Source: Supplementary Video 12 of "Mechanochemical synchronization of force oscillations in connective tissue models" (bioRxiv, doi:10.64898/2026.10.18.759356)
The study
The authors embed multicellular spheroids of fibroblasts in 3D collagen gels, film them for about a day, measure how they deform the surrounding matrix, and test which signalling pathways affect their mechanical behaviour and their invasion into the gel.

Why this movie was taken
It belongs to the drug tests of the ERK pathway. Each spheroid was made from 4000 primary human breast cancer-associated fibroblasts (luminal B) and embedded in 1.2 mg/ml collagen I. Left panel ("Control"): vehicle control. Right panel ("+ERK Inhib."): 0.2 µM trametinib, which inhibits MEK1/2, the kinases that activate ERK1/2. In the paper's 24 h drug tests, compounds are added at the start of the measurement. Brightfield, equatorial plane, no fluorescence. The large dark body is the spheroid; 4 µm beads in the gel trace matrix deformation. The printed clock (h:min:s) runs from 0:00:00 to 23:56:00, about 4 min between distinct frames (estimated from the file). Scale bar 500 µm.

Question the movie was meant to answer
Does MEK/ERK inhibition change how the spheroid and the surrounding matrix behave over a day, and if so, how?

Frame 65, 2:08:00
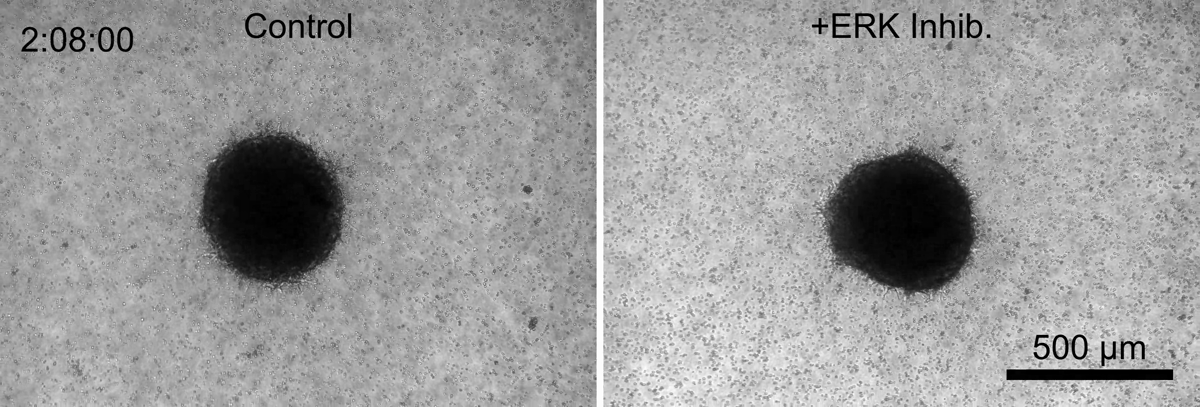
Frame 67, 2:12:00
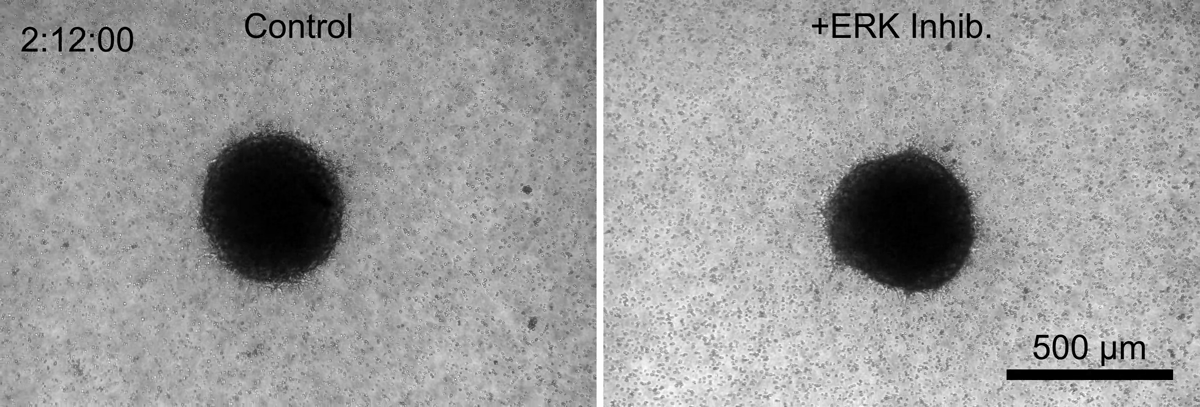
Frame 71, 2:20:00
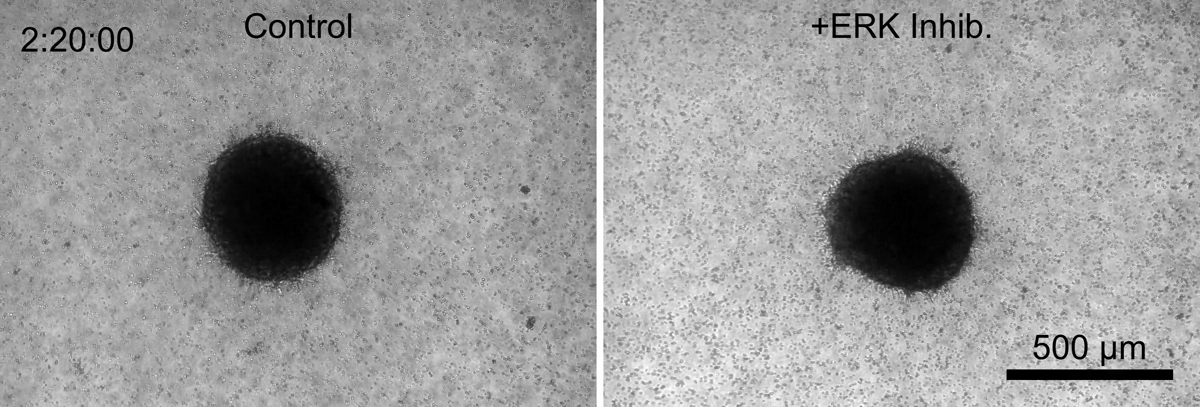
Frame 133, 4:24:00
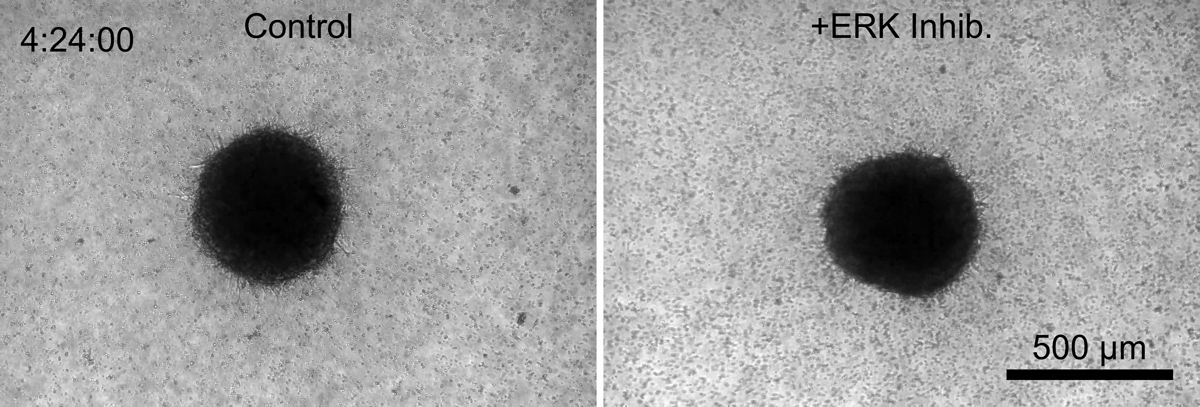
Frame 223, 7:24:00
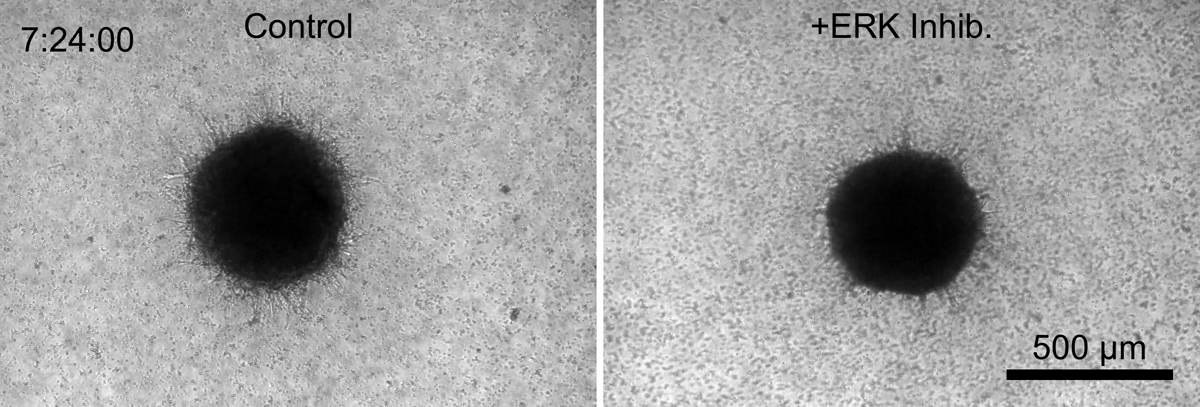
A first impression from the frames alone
MEK inhibition removes the collective force rhythm but leaves the steady pull intact. The notes count about 60 outward recoils of the gel around the control and only six small ones around the trametinib-treated spheroid. The treated gel still moved in at least as far (about 290 against 190 µm) and was still creeping in at the end. A general loss of contractility or a toxic effect should reduce the mean pull as well. Rhythm and mean traction are therefore separable, and MEK/ERK may act on the relaxation or synchronising step rather than on force generation. ERK activity is known to pulse and to be mechanosensitive in other cells; its role here is inference. There is one spheroid per condition and no ERK readout.

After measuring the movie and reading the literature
Drug stops the spheroid's pulses, not its pull
In one treated fibroblast ball beside one control, blocking the MEK enzyme almost abolished the brief let-go pulses while the ball pulled the gel in at least as strongly; the source paper already reports this with replicates.

A fibroblast spheroid in collagen pulls the gel inward for a day and lets go briefly and collectively every 20-40 minutes. The first reader proposed that trametinib removes this rhythm, leaves the steady pull, and may act on relaxation or synchrony.

What this movie cannot test comes first: it has one spheroid per condition, no ERK readout, no washout and 4-min frames. Mechanism is therefore untested.

The observation is right for this pair. In the same annulus the control made 57 coherent recoils above 0.9 µm and the treated spheroid 5; above 3 µm it was 38 against 0. Counting any size it was 67 against 20, so pulses are reduced strongly rather than removed. Net inward movement was 176 µm control and 267 µm treated, faster from the first two hours. Blurring the control to mimic the treated focus kept its 67 events, though its net movement dropped to 142 µm. At matched movement the treated gel fluctuated threefold less, at different hours. An untreated spheroid in SI Video 1 reached 228 µm, so 'pull retained' is safe here but 'pull raised' is not.

Untreated CAF spheroids pulsed in 2 of 2 other movies, with variable number. One untreated healthy-fibroblast spheroid nearly lacked pulses. Variation could mimic the effect in a single pair; the paper's 17 treated spheroids make that unlikely.

On mechanism, lost synchrony alone should leave local pulses. Twelve of twelve sectors were quiet and residual fluctuations were shared, but an imposed 0.3 px local pulse was read at about the 0.2 px threshold, so weak ones would be missed. Blocked relaxation alone should lock tension high; microtissue traces seem to settle near their troughs (by eye), and tension there falls somewhat, which also counts against a general 'pull retained'. The twitch test was undecided. I prefer a role in generating the pulse, at about 0.55.

The finding is the source paper's own: text, Fig 3b-c, Fig 4b, ED Figs 11, 13 and 14 (+11%, -77%, -73%) and Discussion. By eye, one paired experiment in ED Fig 11 has lower contractility with drug. ED Figs 9 and 15 were not opened. Elsewhere, MEK inhibition lowered TGFβ-induced gel contraction, and sustained and periodic modes are known in single myofibroblasts. What is left as new is a one-spheroid sector measurement, of modest value.

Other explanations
1. ERK acts on the SYNCHRONISING step (about 0.12). Predicts local out-of-phase pulses in treated gel. In 12 of 12 sectors the treated gel was quiet, and what fluctuation remained was shared (mean pair correlation 0.87-0.94 after 5 h); 5 local outward deviations >0.2 px against 53 in control. Limits: an imposed 0.3 px pulse was read as only 0.19-0.22 px, right at that threshold, so smaller local pulses would be missed; the gel smooths local forces; single-cell pulses are invisible. This weakens the rival but does not exclude it.

2. ERK acts on the RELAXATION step (about 0.2). Fits the smooth, higher pull. Inward excursions also fell (15 against 72 beyond 0.25 px), but 13 of 15 and 64 of 72 followed an outward frame within 12 min, so most are recoveries and the test is weak. The pre-recoil twitch was undecided (-0.27±0.19 µm/frame, n=10; control -0.51±0.22, n=52). Microtissue troughs argue against it, by eye.

3. Toxicity or general loss of force (<0.03): contradicted by continuing pull.

4. Imaging artefact (<0.03): blur matching and synthetic shifts.

5. Stiffer, more strained gel hides equal force pulses (<0.1): matched movement (not matched time) and the paper's force-converted amplitude of -73% argue against it.

6. Spheroid-to-spheroid variation: cannot be excluded from this movie alone (n=1 each; untreated counts range widely); <0.05 given the paper's n=17.

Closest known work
Nearest: the source preprint itself, PMC13738475 (read by DOI: passages and figures) - same drug, dose, cells and finding, with replicates.
PMC3077328 (opened, passages): U0126 lowers TGFβ-induced fibroblast contraction of collagen gels; opposite sign for pull, different cells and assay, no pulses in what I read.
PMC3653915 (opened, passages): sustained Rho-dependent and weak periodic calcium-linked contraction in single myofibroblasts; same idea of two modes, no MEK test in what I read.
PMC8548211 (opened, passages): ERK waves in MDCK cells, 200 nM trametinib lowers the biosensor; epithelial, no force reading in what I read.
PMC7192581 (term search, no match): force method only.
PMC12395394 (abstract only): theory of excitable pulses.
Left as new: only the one-spheroid sector measurement, which I did not see in the parts read.

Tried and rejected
First annulus centres were 15-25 px too low; repeated with corrected centres, same outcome. Defocus, drift and detection limit tested as causes: events unaffected, control net movement fell from 176 to 142 µm with blur. Gel pre-strain tested by matching accumulated movement. Pre-recoil inward twitch: undecided, not used. Inward-burst count: mostly recoveries, weak. SI Video 2 rerun with a nearer annulus and smaller blocks: one clear recoil at about 9.4 h detected, the rest flat, so the low count is not a tracking failure. Not possible here: ERK activity, washout, replicate treated movies, single-cell tension.

